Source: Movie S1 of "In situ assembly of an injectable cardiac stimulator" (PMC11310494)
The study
The authors develop an injectable mixture of a conductive polymer (A5) and a monomer (ETE-BuSA), meant to form a soft electrode on the heart, and test it in zebrafish and chicken embryos. After a 1.0 V bias is applied for 5 min the material is called eBICS.

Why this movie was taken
It is the test on an isolated heart, away from other tissues. A heart dissected from an adult wild-type (AB) zebrafish lies in Ringer's solution (27 °C in the methods), with eBICS placed so that it touches the atrium. Single colour view, no fluorescent marker; eBICS is the dark material. By the methods, a gold-coated tungsten microelectrode contacts eBICS (the probe at upper left fits this) and a counter electrode sits in the surrounding solution; the small dark object at the bottom edge is not identified. The stimulator supplies square pulses of 4 V, 10 ms wide. When pulses are on or off is not marked in the two frames seen. Frame interval, playback speed and scale are not given; many frames are duplicates.

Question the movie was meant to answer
How does the isolated heart, in contact with eBICS, move over the recording, and does its beating change when electrical pulses are delivered through the material?

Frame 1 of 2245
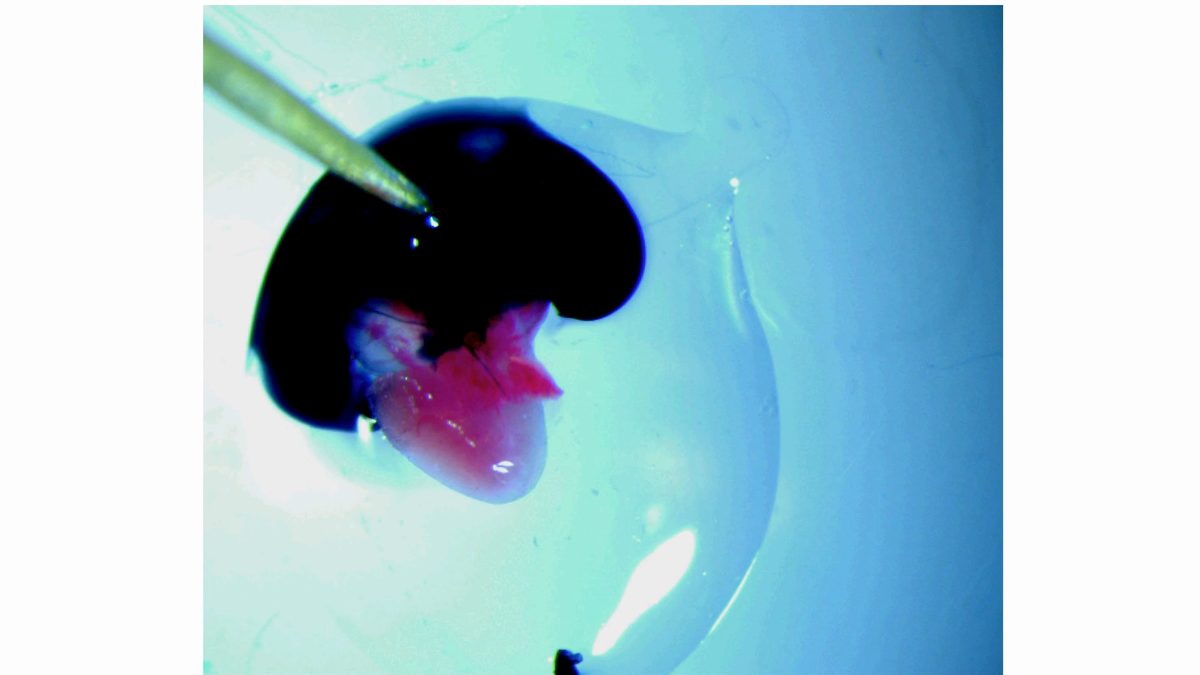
This is a whole adult zebrafish heart, cut off from the body's nerves and circulation but able to beat by itself. Its ventricle is the rounded, translucent pink chamber with the free apex. The deeper red, thin-walled, ragged-edged tissue at its base is most likely the atrium, partly hidden under eBICS, and the pale tissue on the other side of the base is probably the bulbus arteriosus, the elastic outflow chamber.

In zebrafish, pacemaker cells at the sinoatrial junction are known to start each beat. Excitation spreads through gap-junction-coupled atrial cardiomyocytes, slows at the atrioventricular canal, then triggers the ventricle, with calcium entry driving contraction. The experiment asks whether pulses passed through eBICS can depolarise the atrial muscle it touches and so impose their own rhythm. Convincing capture would mean contractions locked to the pulses, with the ventricle following the atrium; a twitch alone could also reflect direct current spread to the ventricle.

At this moment the red colour suggests that blood remains in the chambers, and the ventricle looks smooth and intact. The probe meets the eBICS rather than the heart. One still cannot show whether the heart is beating, which phase it is in, or whether pulses are on.

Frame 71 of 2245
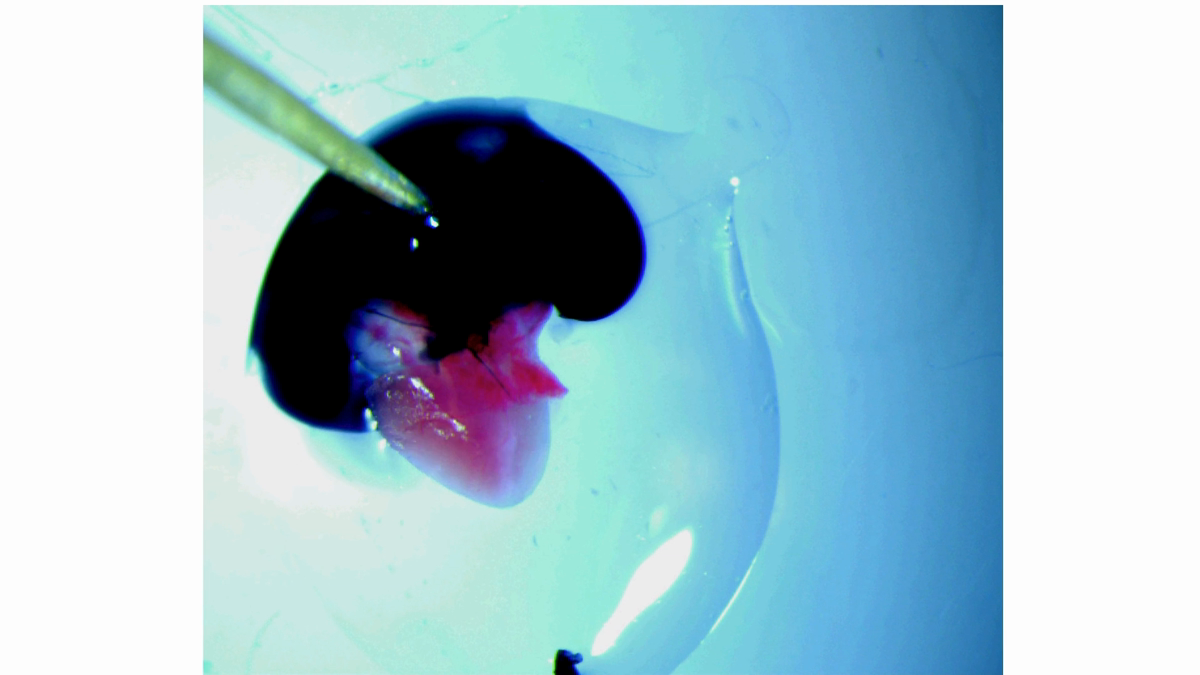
The isolated heart is beating, and its atrium fires before its ventricle. Three beats fall in this stretch, separated by about 24 and then 44 frames. The first and second are caught as full ventricular systole: the wall is smooth, the lengthwise crease is gone and the apex is drawn toward the base. The same state in the opening frame was therefore a contracted ventricle. Between beats the ventricle lies slack and creased, probably an underfilled diastole with no venous return to stretch it.

The third beat shows the sequence. Just before the current frame the atrium's free corner pulls in and its wall bunches into deeper red folds while the ventricle is still slack. In the current frame the atrium has regained its pointed outline and the ventricle is partly smoothed. An atrium that shortens over a resting ventricle is contracting by itself, not being tugged. The wave then presumably crosses the slow atrioventricular canal and triggers calcium release in the ventricular wall. This order fits the heart's own pacemaker, and no sign of stimulation is in view.

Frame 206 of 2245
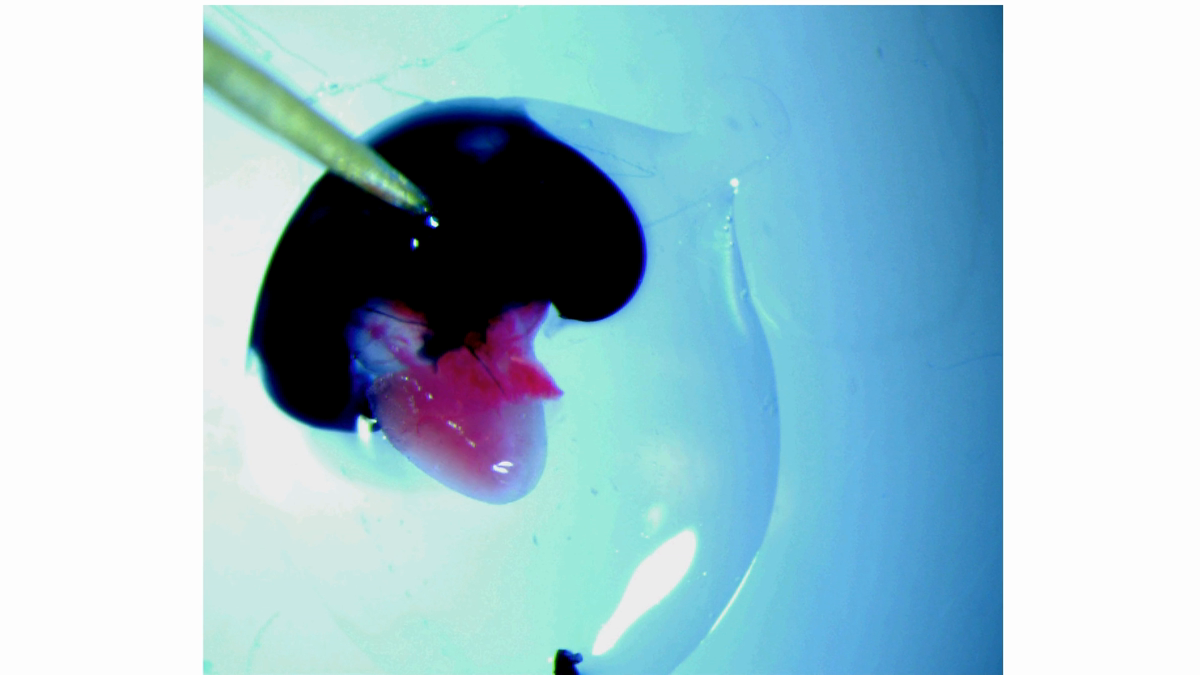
The heart beats in its natural order, atrium then ventricle, but at uneven intervals. Four beats occur in this stretch, separated by about 56, 28 and 24 frames, and the last is the ventricular systole of the current frame. In two of them the atrium's free corner pulls in while the ventricle is slack or only beginning to smooth; in the next distinct image the atrium is spread out again and the ventricle partly smoothed. In a third, both chambers are caught shortened together. The last beat is seen only as ventricular systole, its atrial phase probably falling between images.

The whole beat is over within two or three distinct images, each of which lasts about six frames. The lag between chambers is therefore short; paced adult zebrafish hearts show an atrioventricular delay near 50 ms [PMC10969970].

No beat is seen that starts in the ventricle, which argues against a ventricular focus. The uneven intervals suggest a pacemaker that fires irregularly after dissection, although why is a guess.

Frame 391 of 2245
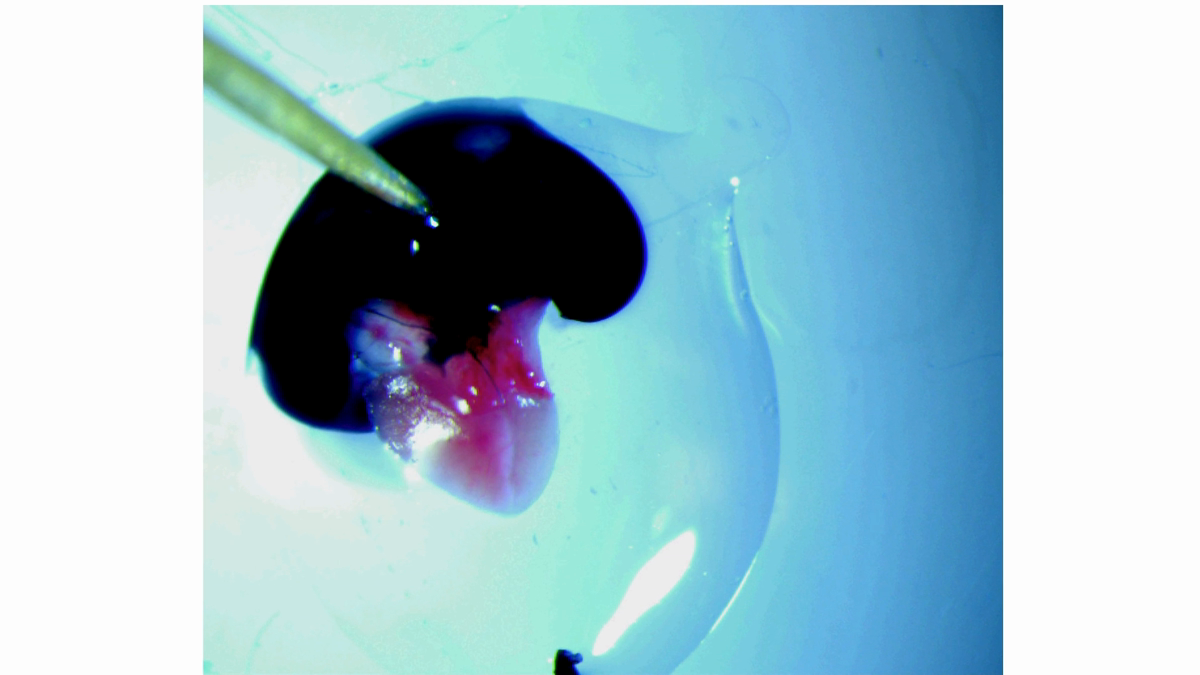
The heart keeps beating irregularly and is now caught at the start of a beat, with the atrium contracting over a still slack ventricle. Four beats precede this one in the stretch, and successive beats are separated by about 24 to 56 frames. Two are caught as full ventricular systole with the apex drawn in; in the other two the atrium is contracted while the ventricle is already partly shortened.

In the current frame the atrium's free corner has pulled in and its wall has bunched into deeper red folds near the atrioventricular junction, where shortened muscle packs tissue and trapped blood closer together. The ventricle stays creased, with no clear filling, perhaps because the cut heart holds little blood to move. Its own response is not yet visible here.

During the longer rests the slack ventricle only creeps slowly in shape, without the small reset that follows each beat, so the long intervals probably contain no hidden beats. The unevenness therefore seems to belong to the pacemaker. It sets an irregular baseline against which any effect of pulses through eBICS must be judged.

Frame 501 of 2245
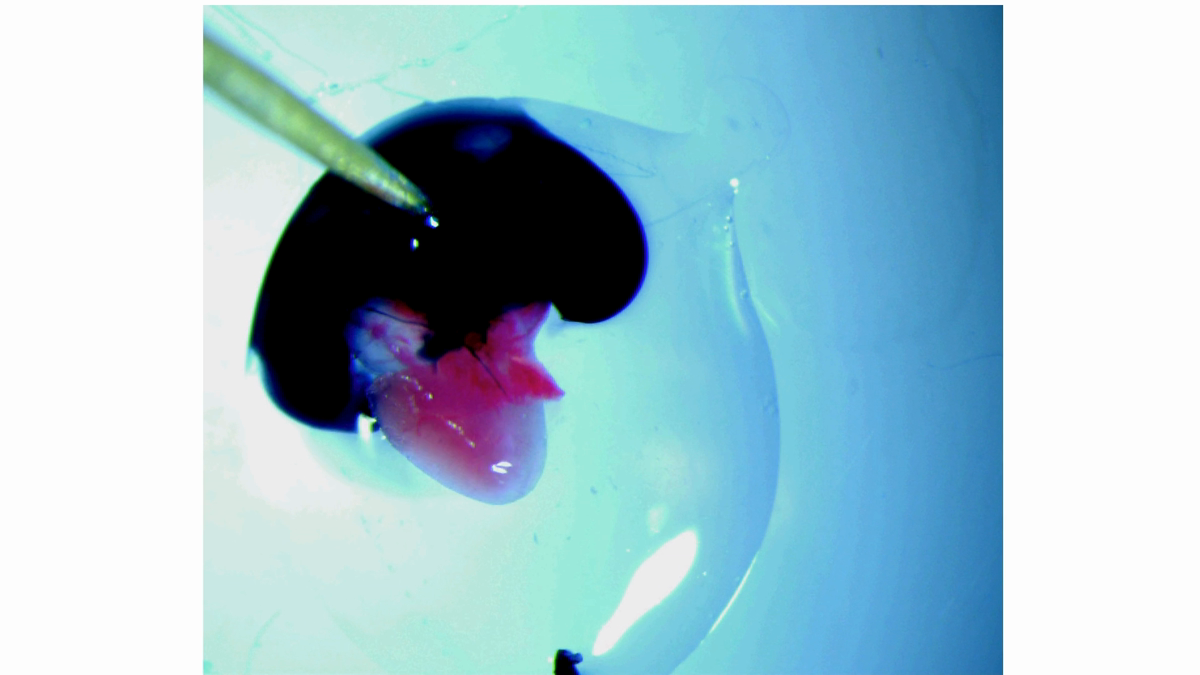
The atrial contraction just seen is followed at once by a ventricular response, and the heart then beats three more times. In the next distinct image the atrium is spread out again and the ventricle is partly smoothed; it then falls slack. That image probably shows the late part of a brief systole, so this impulse most likely crossed the atrioventricular canal rather than being blocked.

The next three beats follow at intervals of about 48, 24 and 36 frames. The first is a full ventricular systole, the second catches atrial shortening with the ventricle already smooth, and the third begins with the atrium drawing in over a creased ventricle and ends in the smooth, tightly drawn-in ventricle of the current frame. In each beat the phases seen fit atrium-first order, with one ventricular contraction for each visible atrial one.

The intervals remain uneven, although nothing marks a pulse. The pacemaker itself probably varies, perhaps because cutting out the heart removed its nerves or injured tissue at the venous pole.

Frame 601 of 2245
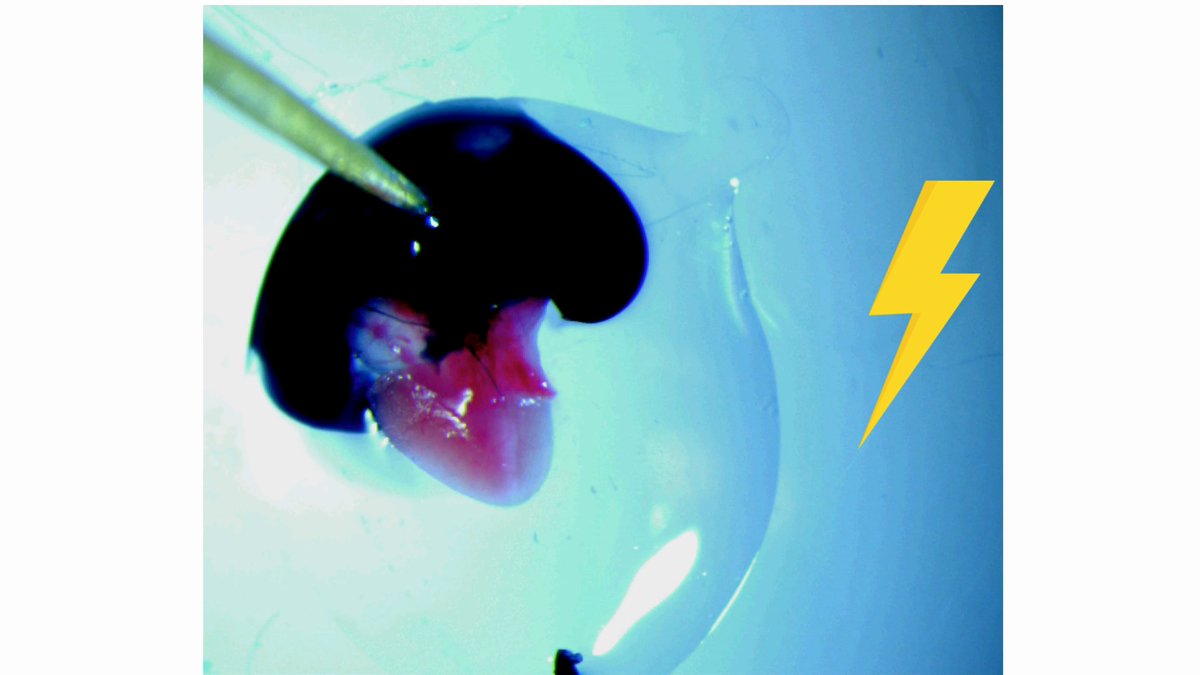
The heart reaches the start of marked stimulation still in its own irregular rhythm. It beats twice on the way: once as full ventricular systole, then once with the atrium's corner drawn in and the ventricle partly shortened, followed by ventricular relaxation. These beats and the one in the current frame are separated by about 24 and 40 frames, within the range already seen.

A lightning symbol added by the authors now appears, probably marking pulse delivery, and the heart is contracting in both chambers. The atrium's free corner is pulled in and its wall is bunched, while the ventricle has lost its crinkling and its apex is partly drawn up, although a faint lengthwise crease remains. Earlier spontaneous beats passed through this same state, so both chambers can look shortened together even in atrium-first order.

This contraction cannot be credited to a pulse. It comes about as long after the previous beat as the resting pacemaker would allow, so it may be spontaneous. What would show capture is a change of rhythm from here on.

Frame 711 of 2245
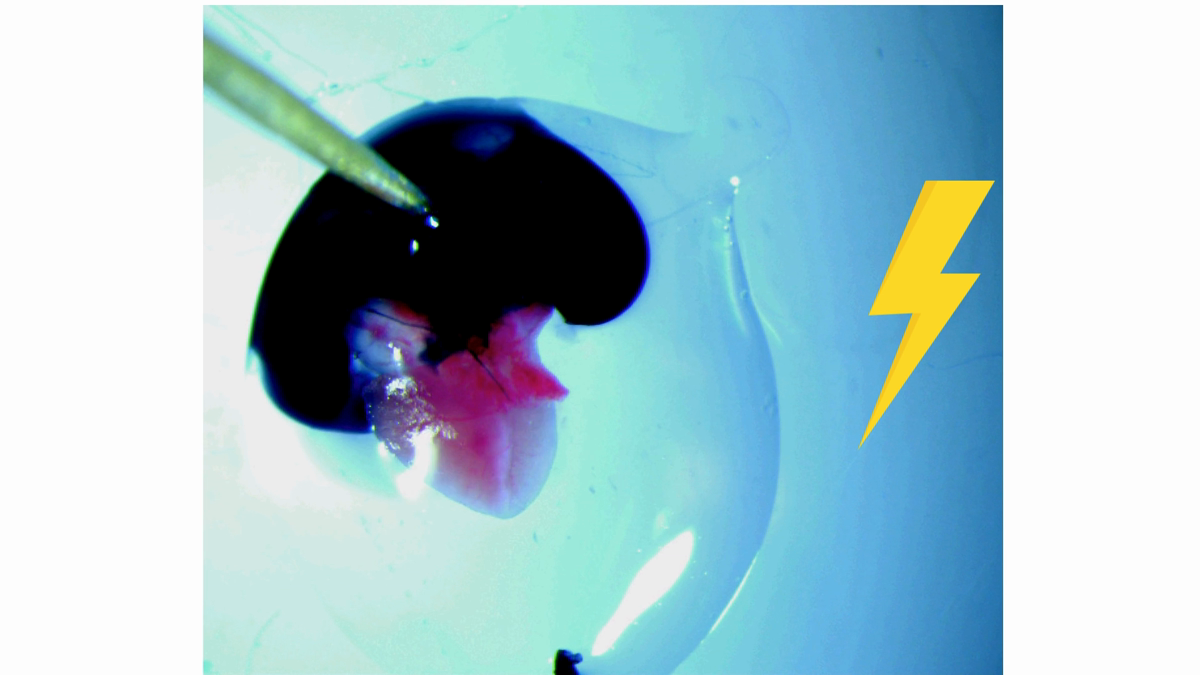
With stimulation on, the heart changes rhythm: it now beats fast and almost evenly. After a short gap the ventricle shortens about seven times in this stretch, at intervals of only 12 to 20 frames, against 24 to 56 before the symbol. Slack, creased images alternate with smooth, drawn-in ones, so the ventricle still relaxes between beats, and it is slack in the current frame. Its rests have shortened most, as expected when each new depolarisation arrives before the heart's own pacemaker would fire.

The atrium takes part. In at least two of these beats its free corner pulls in and its wall bunches while the ventricle is also shortened. Unlike before, atrial shortening over a fully slack ventricle is not seen, so the chambers may be closer in time or the stage may fall between images.

The change begins within about 20 frames of the symbol, which fits pulses through eBICS pacing the atrium it touches. Current spreading directly to the ventricle could also contribute. The symbol stays on throughout, so it marks a period and not single pulses.

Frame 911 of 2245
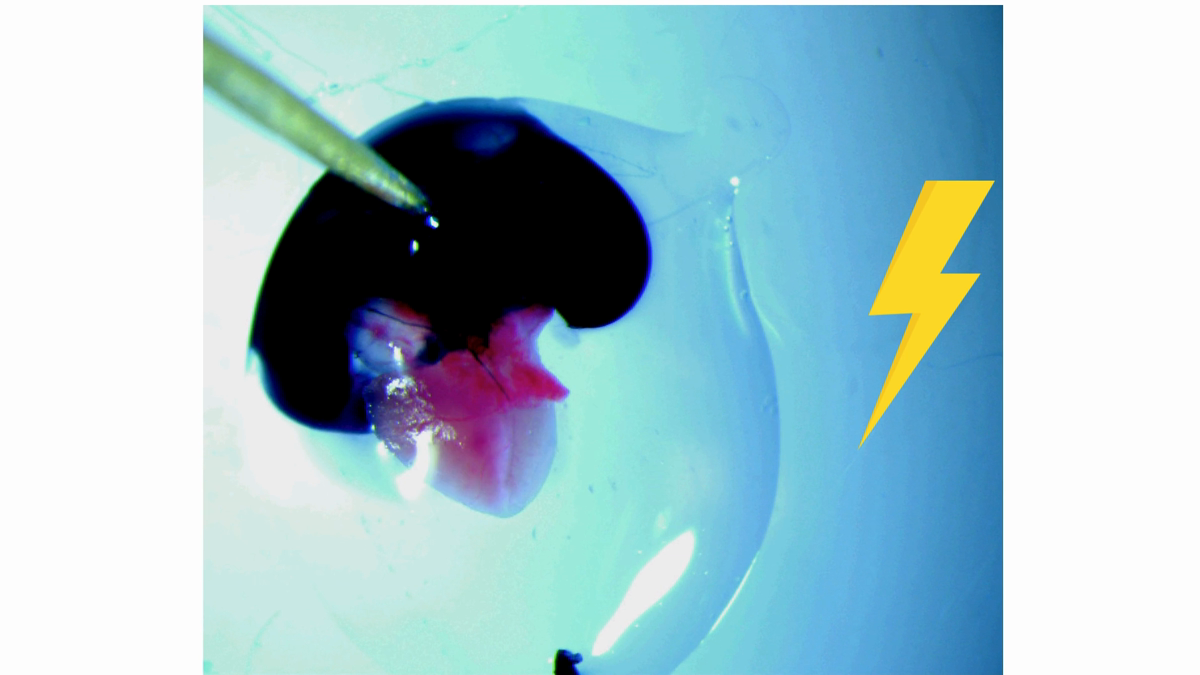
Stimulation holds the heart at a fast, clock-like rhythm. The ventricle shortens about 14 times in this stretch, close to once every 14 frames, and the beats keep step from the beginning of the stretch to its end. Before the symbol the heart beat once every 35 frames on average, with no steady period. An irregular pacemaker is unlikely to become this regular by itself, so the pulses have probably captured the heart.

With so few images per beat, the same pattern would also fit a faster rhythm, near one beat every 10 frames. At the slower rate the few atrial contractions caught would come late in ventricular systole; at the faster rate they would come before it. The second is the natural order, but the first could occur if current excited the ventricle directly and the wave ran back to the atrium.

The atrium contracts clearly with the ventricle early in the stretch and shows only slight corner movements later. Its shortening may be weaker, or may fall between images. The ventricle still returns to a creased shape between most beats, including now, although some contractions are weaker.

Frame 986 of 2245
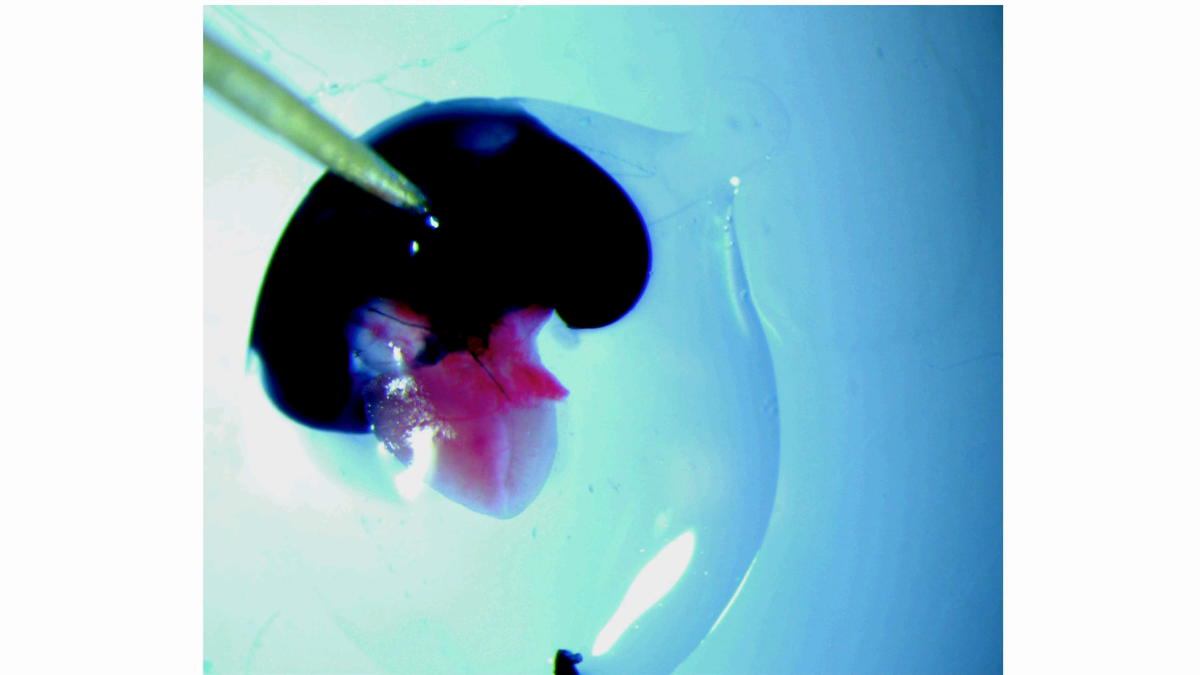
The fast rhythm stops, and the heart rests. Three more ventricular contractions come at 12 to 16 frame intervals: the crease disappears, the apex draws in, and the wall slackens again, completely after the first and only partly before the last. In that last contraction the atrium's corner is also drawn in. The ventricle then settles into its creased shape and stays there, with the atrium spread and pointed, through the current frame.

The beating ends about 30 frames before the lightning symbol disappears. The symbol therefore marks the stimulation only roughly: the pulses may have stopped earlier, or the last ones failed to capture. Either way, the rhythm does not continue by itself, as it might in a re-entrant or injury-driven tachycardia. This supports pacing through eBICS.

The rest is already longer than any interval during the fast rhythm. The heart is probably waiting for its slower pacemaker, perhaps briefly suppressed by the fast drive. The muscle relaxes fully, so no lasting contracture is seen.

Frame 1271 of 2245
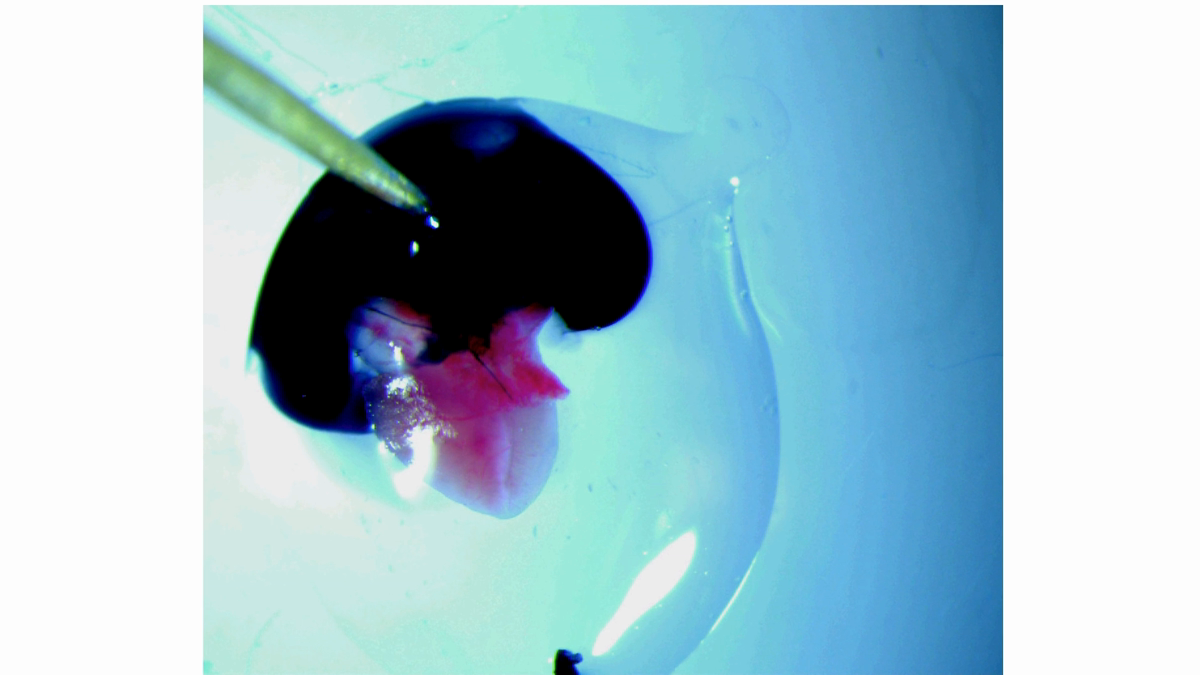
With stimulation over, the heart resumes its own slower beat and its atrium-first order. Seven beats occur in this stretch, the first about 56 frames after the last fast beat and the others 24 to 60 frames apart, averaging about 40. This resembles the rate before stimulation and is far below the rate during it.

In the first four beats the atrium is caught contracting, its corner pulled in and its wall folded, while the ventricle is slack or just beginning to shorten. The ventricle smooths in the next distinct image. The later beats are seen only as ventricular systole, with the atrial phase probably missed. The atrium that touched eBICS can therefore still fire and still drive the ventricle after the pulses.

The first pause is not clearly longer than ordinary spontaneous intervals, so strong suppression of the pacemaker by fast pacing is not evident. The return to slow, uneven beating strengthens the case that the pulses imposed the fast rhythm. Both chambers are resting in the current frame.

